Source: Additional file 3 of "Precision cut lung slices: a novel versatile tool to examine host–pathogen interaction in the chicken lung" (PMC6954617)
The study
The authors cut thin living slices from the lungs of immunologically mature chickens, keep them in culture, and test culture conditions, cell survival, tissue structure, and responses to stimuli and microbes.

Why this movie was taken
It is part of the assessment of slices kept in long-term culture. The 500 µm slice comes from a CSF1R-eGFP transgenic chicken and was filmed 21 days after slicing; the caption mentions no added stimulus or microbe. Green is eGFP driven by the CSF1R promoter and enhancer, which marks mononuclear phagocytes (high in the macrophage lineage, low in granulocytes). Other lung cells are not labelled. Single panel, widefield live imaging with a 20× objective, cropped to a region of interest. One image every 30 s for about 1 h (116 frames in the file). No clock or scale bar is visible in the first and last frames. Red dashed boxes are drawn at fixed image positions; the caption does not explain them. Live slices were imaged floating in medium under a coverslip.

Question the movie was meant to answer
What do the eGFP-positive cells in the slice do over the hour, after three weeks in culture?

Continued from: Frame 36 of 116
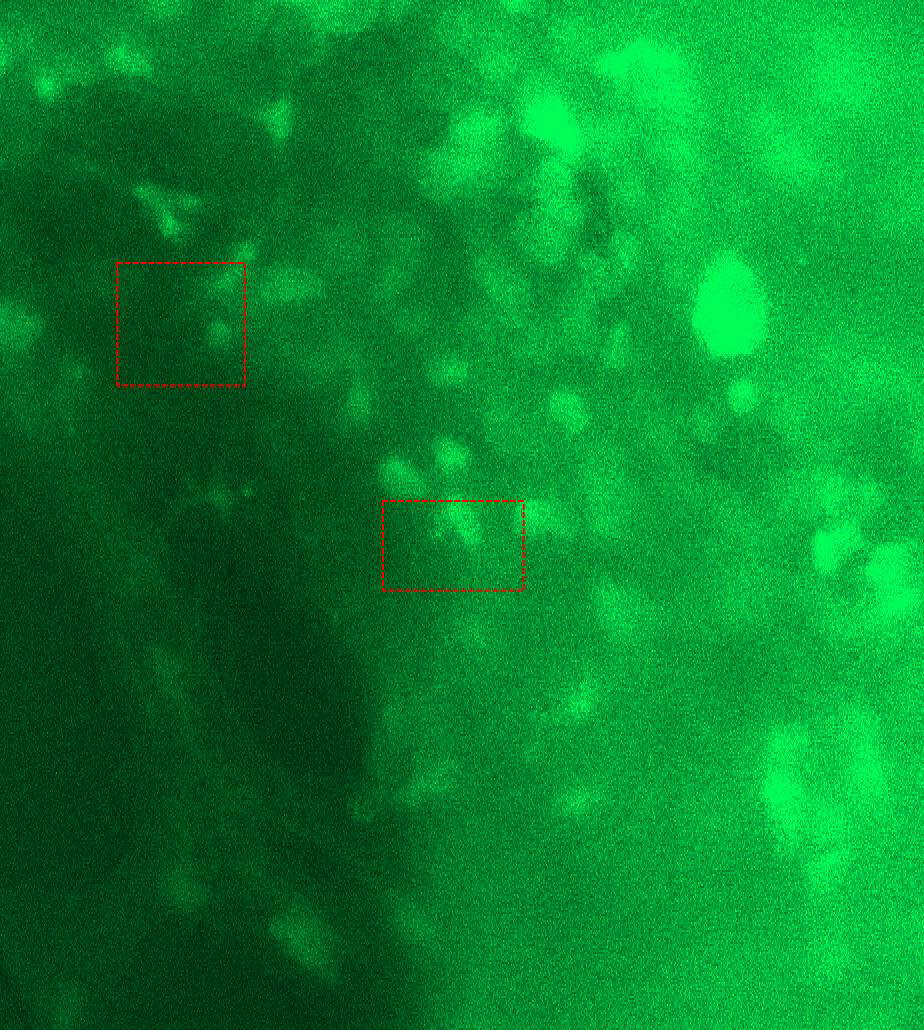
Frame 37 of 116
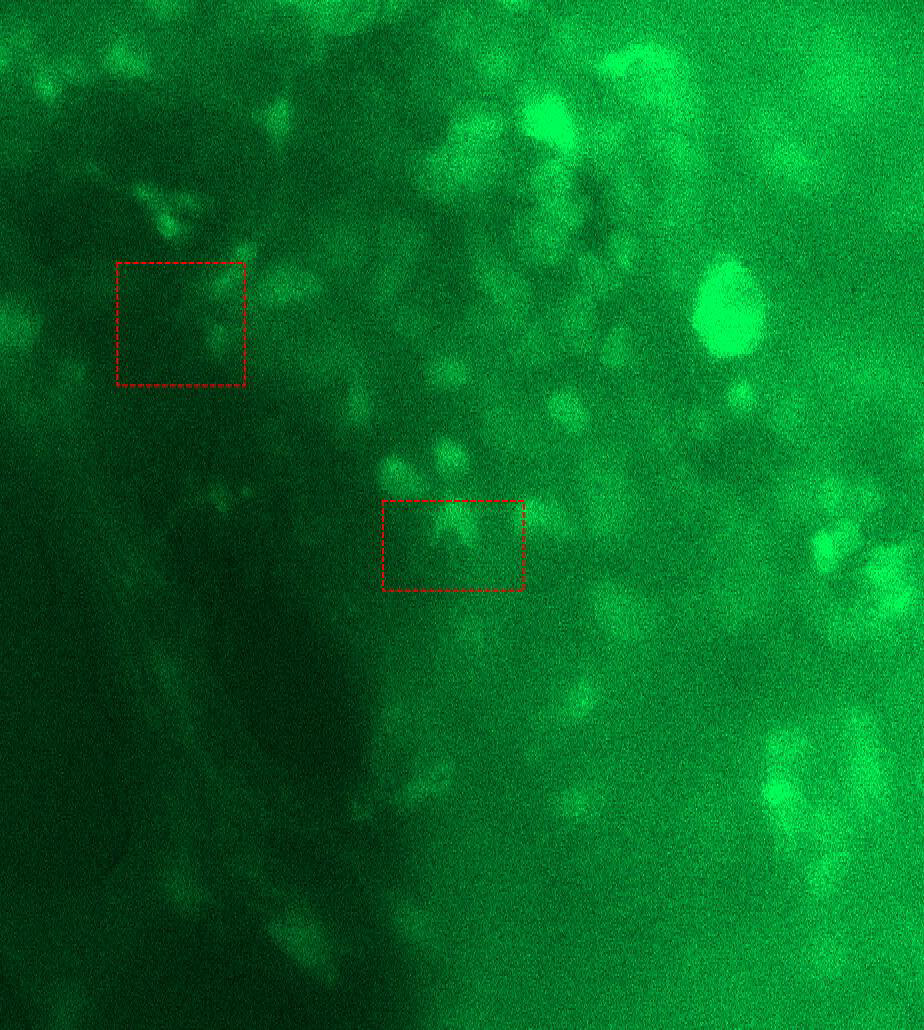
The phagocyte in the tissue-side box still has its prong 30 seconds on, and it now straddles in an inverted V, with one arm toward the dark zone and the other toward the tissue. The prong looks wider and more distinct from the body, which modestly supports a real actin-driven protrusion. The cell is probably holding two competing fronts, as macrophages often do before one wins or both retract. Its body has not advanced.

Other changes this time point to refocusing. The strand across the dark zone sharpens, the forked cell's lower bead and far process become clearer, and the small body inside the nearly empty box blurs. That blurring favours focus over rounding up for its earlier appearance.

Labelled cells and background dim together, too fast for eGFP loss, and the giant cell's uneven interior shows again within an unchanged outline.

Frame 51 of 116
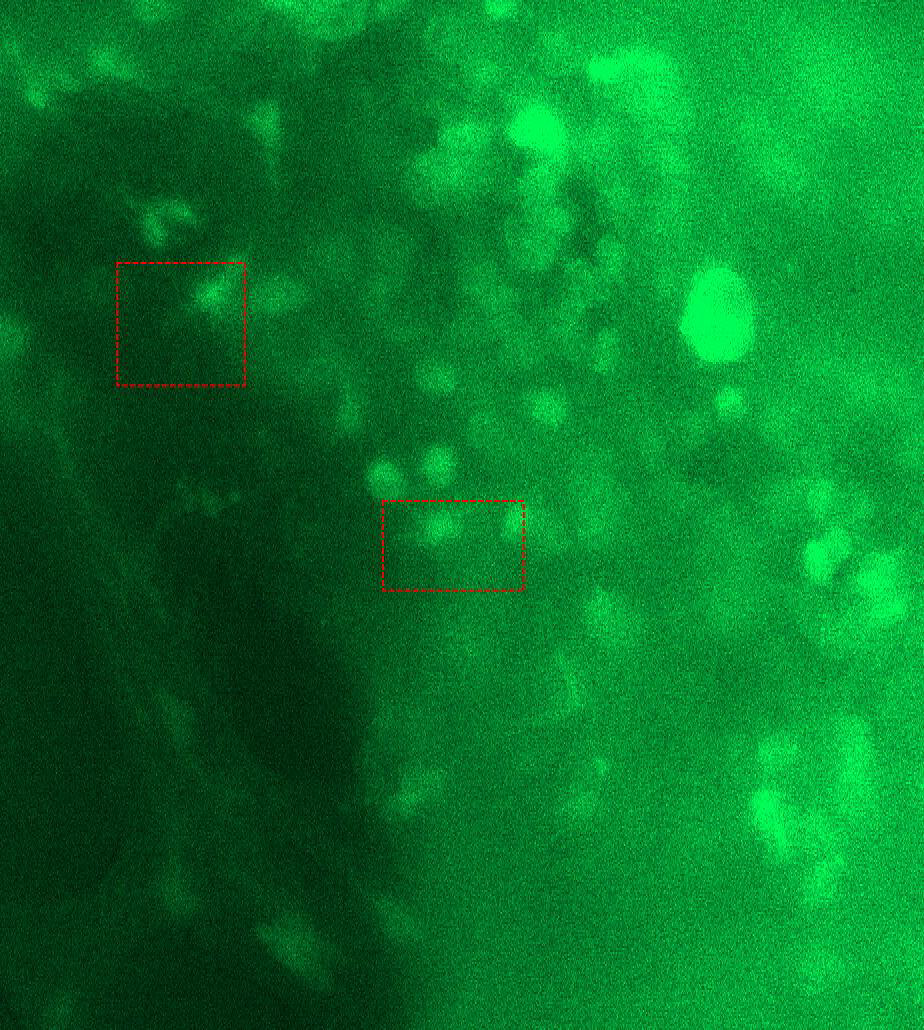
Some macrophage-lineage cells now start to travel, while others only probe. Deeper in the tissue below the tissue-side box, two elongated cells shift past neighbours that stay put. The upper one swings from slanting to upright and curved, and the lower one creeps away from the dark zone, each by about half a cell diameter beyond drift. In the dark zone, a slender labelled cell slides about one cell diameter along the long strand, probably using it as a track. Adhesion at the front and actomyosin pulling the rear would move cells this way.

In the tissue-side box, the phagocyte's inverted V fills in and draws up into a compact body that holds its new place beside the rounded pair. Neither arm won.

At the other box, the small body seen inside fades first, then the neighbouring cell sends a slanting process inward from the tissue side. By the end, a bright body with fine extensions sits just inside. Drift explains part of the entry, but not the change in form; the small body may have joined this cell or left focus.

The forked cell's arms curl into an open ring, with no target visible inside. The giant cell stays put.

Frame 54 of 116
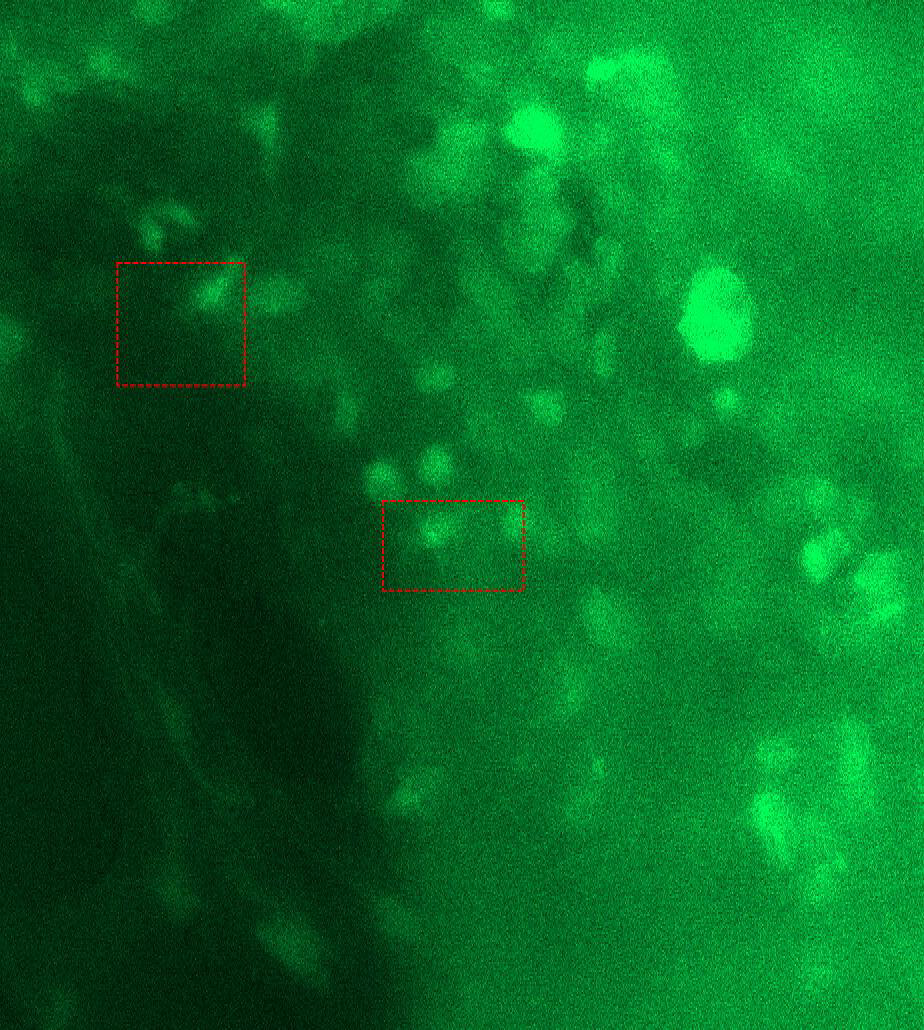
The macrophage-lineage cells keep adjusting their shape over these 90 seconds, an interval too short for slow crawling to stand out from the slice's drift. The phagocyte that reached into the nearly empty box stays at its tissue-side edge, where its body narrows into a slanting streak and its fine inward extensions fade. It may be consolidating along one axis after probing, with actomyosin drawing in the weaker protrusions, but it has not followed them inward.

In the tissue-side box, the recently compacted cell becomes angular again, its brightest part shifting slightly toward the lower end beyond the shared drift. This hints at a new round of probing and needs to persist.

The forked cell's ring is thinning into a bead and a separate-looking arc, giving no support to my suggestion that it was wrapping a target. Focus may contribute, because the strand across the dark zone sharpens while the slender cell below the tissue-side box blurs. The giant cell remains anchored, with its dim upper patch visible again as overall brightness falls.

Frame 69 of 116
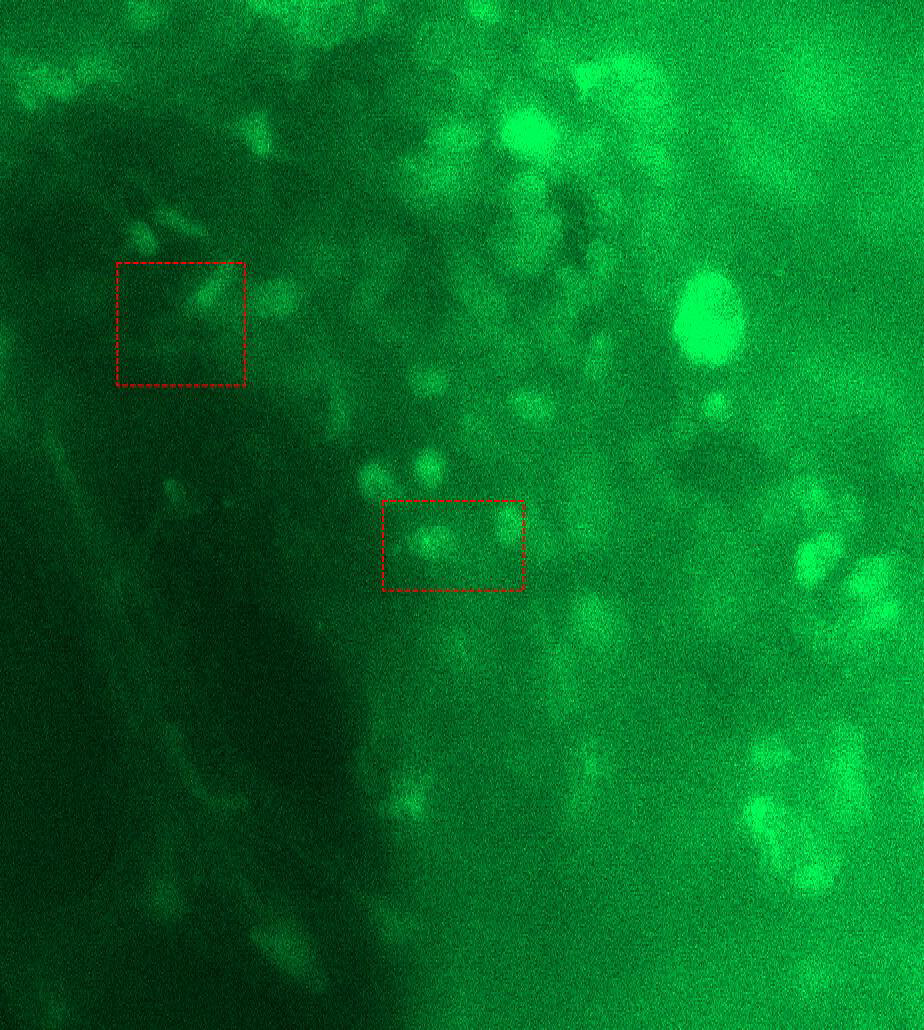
Two macrophage-lineage cells deep below the tissue-side box are now crawling. Over these seven and a half minutes each draws out into a slender, upright shape and advances about one cell diameter beyond the drift, the upper one toward a large rounded cell above it, the lower one up behind it. Nearby rounded cells keep their places, so this is movement through the tissue; actin-driven fronts with actomyosin drawing in the rear would fit. Farther up, a compact oval cell also creeps steadily past its neighbours, but more slowly. In the dark zone, the slender cell on the long strand continues along it and bends at its leading end.

The forked structure's arc straightens into a rod and moves slightly away from the bead, opening a clear gap. I probably erred in treating this as one branching cell: two touching phagocytes separating fits better, although a thin bridge could be out of focus.

The phagocyte inside the nearly empty box thins into a slanting rod without travelling inward. In the tissue-side box, the angular cell flattens and lies crosswise, so its reshaping continues. Near the dark zone's edge, a slanting cell becomes more star-shaped. The giant cell stays anchored.

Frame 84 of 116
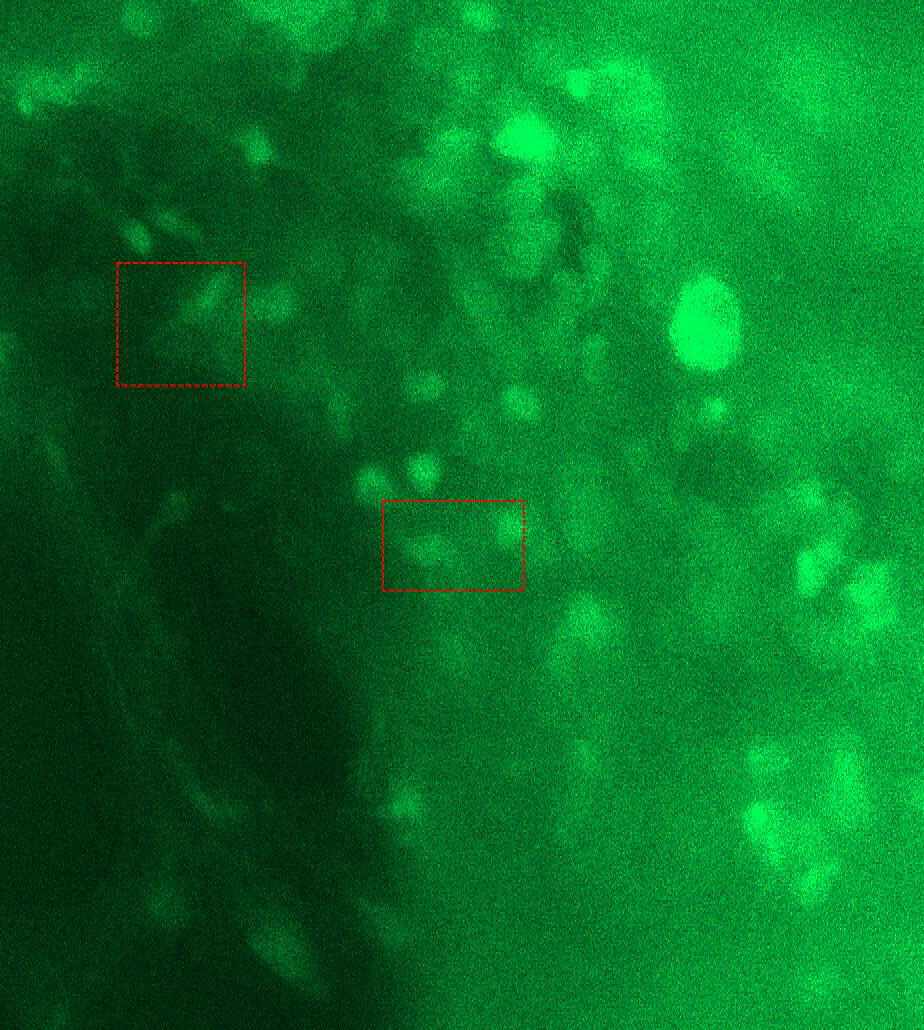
One crawling macrophage-lineage cell reaches a neighbour. The upper of the two cells deep below the tissue-side box closes on the large rounded cell above it and by the end its signal merges with that cell's edge, after travelling about two cell diameters. It may be in contact, or crossing above or below it; widefield light cannot tell. The cell behind it stays slender and has nearly stopped, while the compact oval cell farther up keeps creeping, now about one and a half diameters from its starting neighbours.

In the dark zone, a small labelled body keeps the curved process that has joined it to the long strand since the start. Its body has lost its earlier beads and now sits nearer the strand, so it may be drawing itself along the process.

The two bodies above the nearly empty box stay apart, which strengthens the reading of two cells that had been touching. Inside that box, the rod-like phagocyte narrows while a faint skirt spreads from its inner side, a thin actin-rich sheet or out-of-focus cytoplasm. In the tissue-side box, the flattened cell becomes compact, then dims and spreads without travelling; focus could explain the dimming. The star-shaped cell looks more compact. The giant cell remains anchored.

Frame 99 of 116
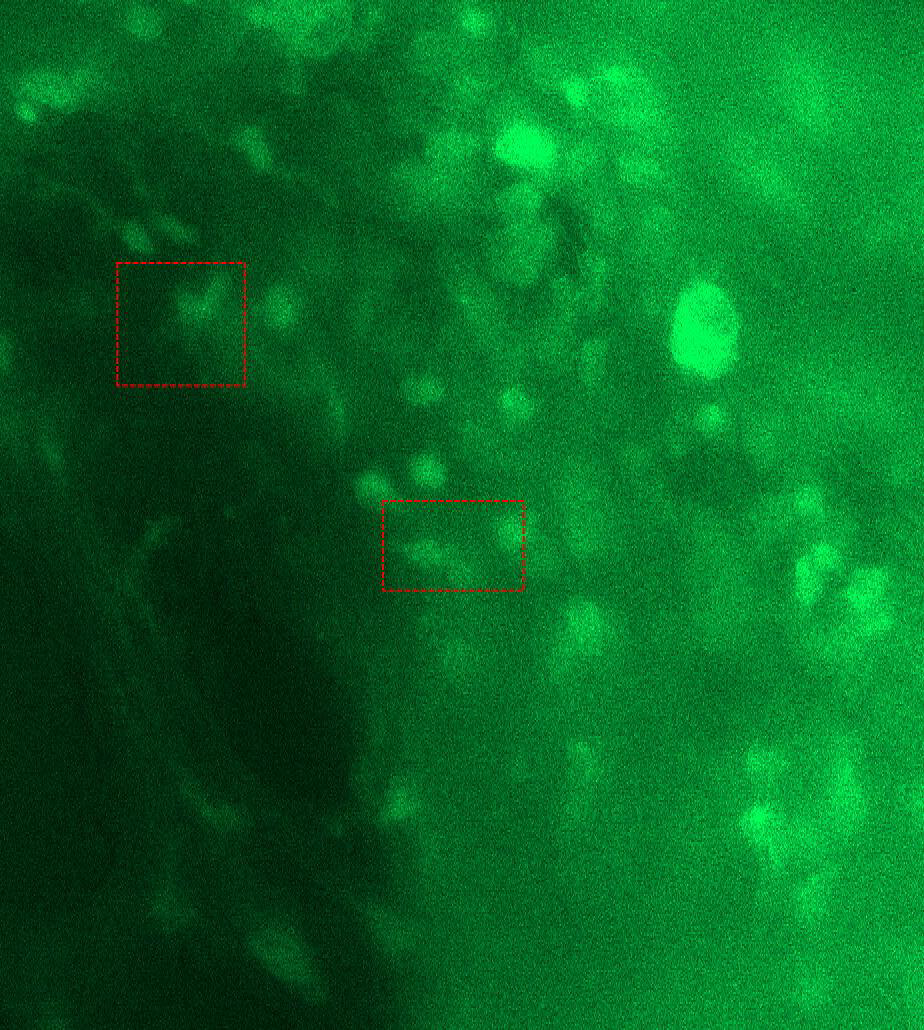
The phagocyte in the nearly empty box probably resumes active probing over these seven and a half minutes. Its slanting rod first acquires a broader inner skirt, then shortens as its brightest part shifts to the inner side, leaving a hooked or V-shaped cell. This supports my earlier suggestion that the skirt was real cytoplasm: actin assembly may be widening a new front while actomyosin draws in the old axis. The cell still does not cross the box. The oval cell beside it rounds into a smaller, brighter sphere. Macrophages in chick embryos round up before dividing (PMC4197536), but detachment, injury or a tilt in depth would look the same, and no division is seen.

In the dark zone, the small body with the curved process moves about one cell diameter along it and stretches into a slender hook near the strand. The process therefore seems to have guided the cell body, so its dimmer look is not loss of the process.

In the tissue-side box, the dim, spread cell sharpens again and trails a slanting extension away from the dark zone, which may be a new process or a neighbour beneath it. The deeper crawling cell still abuts the large rounded cell. The giant cell stays anchored with its dim upper patch visible.

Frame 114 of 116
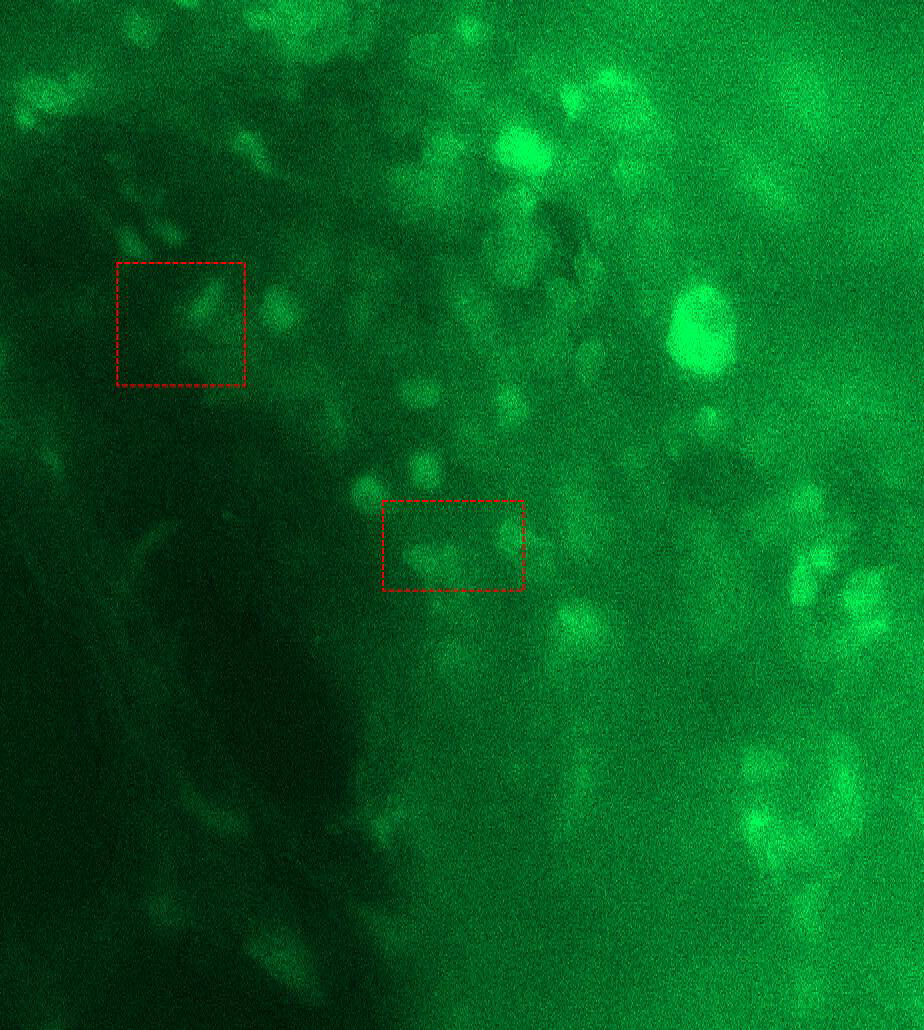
The phagocyte in the nearly empty box abandons its second front within a minute or so: the hook merges back into a slanting streak, then tightens into the same short rod it formed earlier. Actomyosin is probably drawing the failed protrusion in along a preferred axis, set perhaps by attachments to the airway-side tissue. Faint material persists on its inner side, possibly a thin sheet or a deeper neighbour. The rounded cell next to it stays a compact sphere and has not divided.

In the tissue-side box, the cell first keeps its slanting extension, then shortens and broadens crosswise over the last few minutes. It now appears two-lobed, so a neighbour may be overlapping it.

The formerly star-shaped cell at the dark zone's margin becomes angular again, with fine extensions, and its bright centre shifts by about a cell radius beyond the shared drift.

The slow traveller farther up the tissue comes to rest nearly two cell diameters from where it began, and the deeper crawler stays against its large rounded neighbour. The two separated bodies stay apart and the giant cell remains anchored. After nearly an hour, most labelled cells have kept their places, but a few have clearly migrated.

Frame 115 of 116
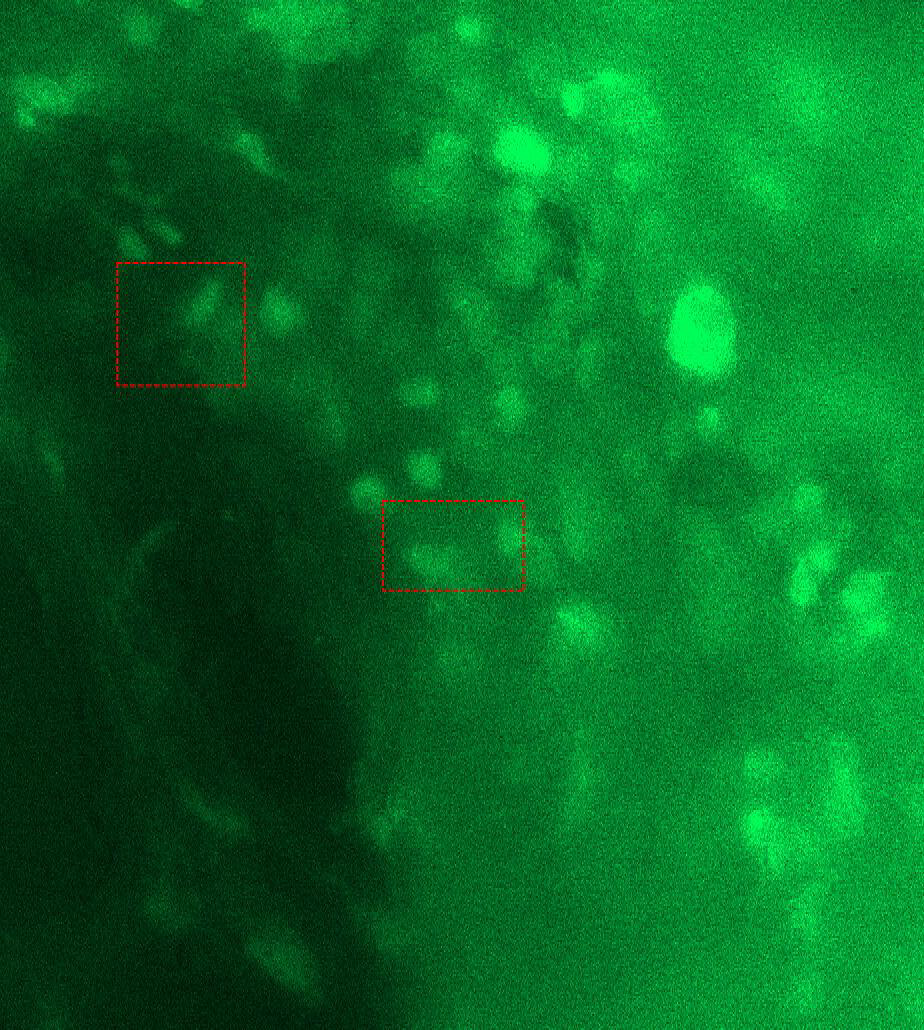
The macrophage-lineage cells make no clear move in these 30 seconds. Fine structures sharpen together across the dark zone, including the long strand and the curved, slender body beside it, so the slice has probably shifted slightly in depth rather than the cells growing new processes.

That refocusing is still informative. Above the nearly empty box, the thin process beyond the two separated bodies becomes clearer again, and the rod-like body now seems to taper toward it. The process has therefore probably persisted out of focus, and may belong to that phagocyte as a long, stable sampling arm; a continuous link is not resolved.

The phagocyte inside that box keeps its short, slanting rod. In the tissue-side box the crosswise cell stays in place, its two lobes slightly less distinct, so one cell or two overlapping cells remains unsettled. The angular cell at the dark zone's margin holds its new position but goes no farther, and the giant cell stays anchored.

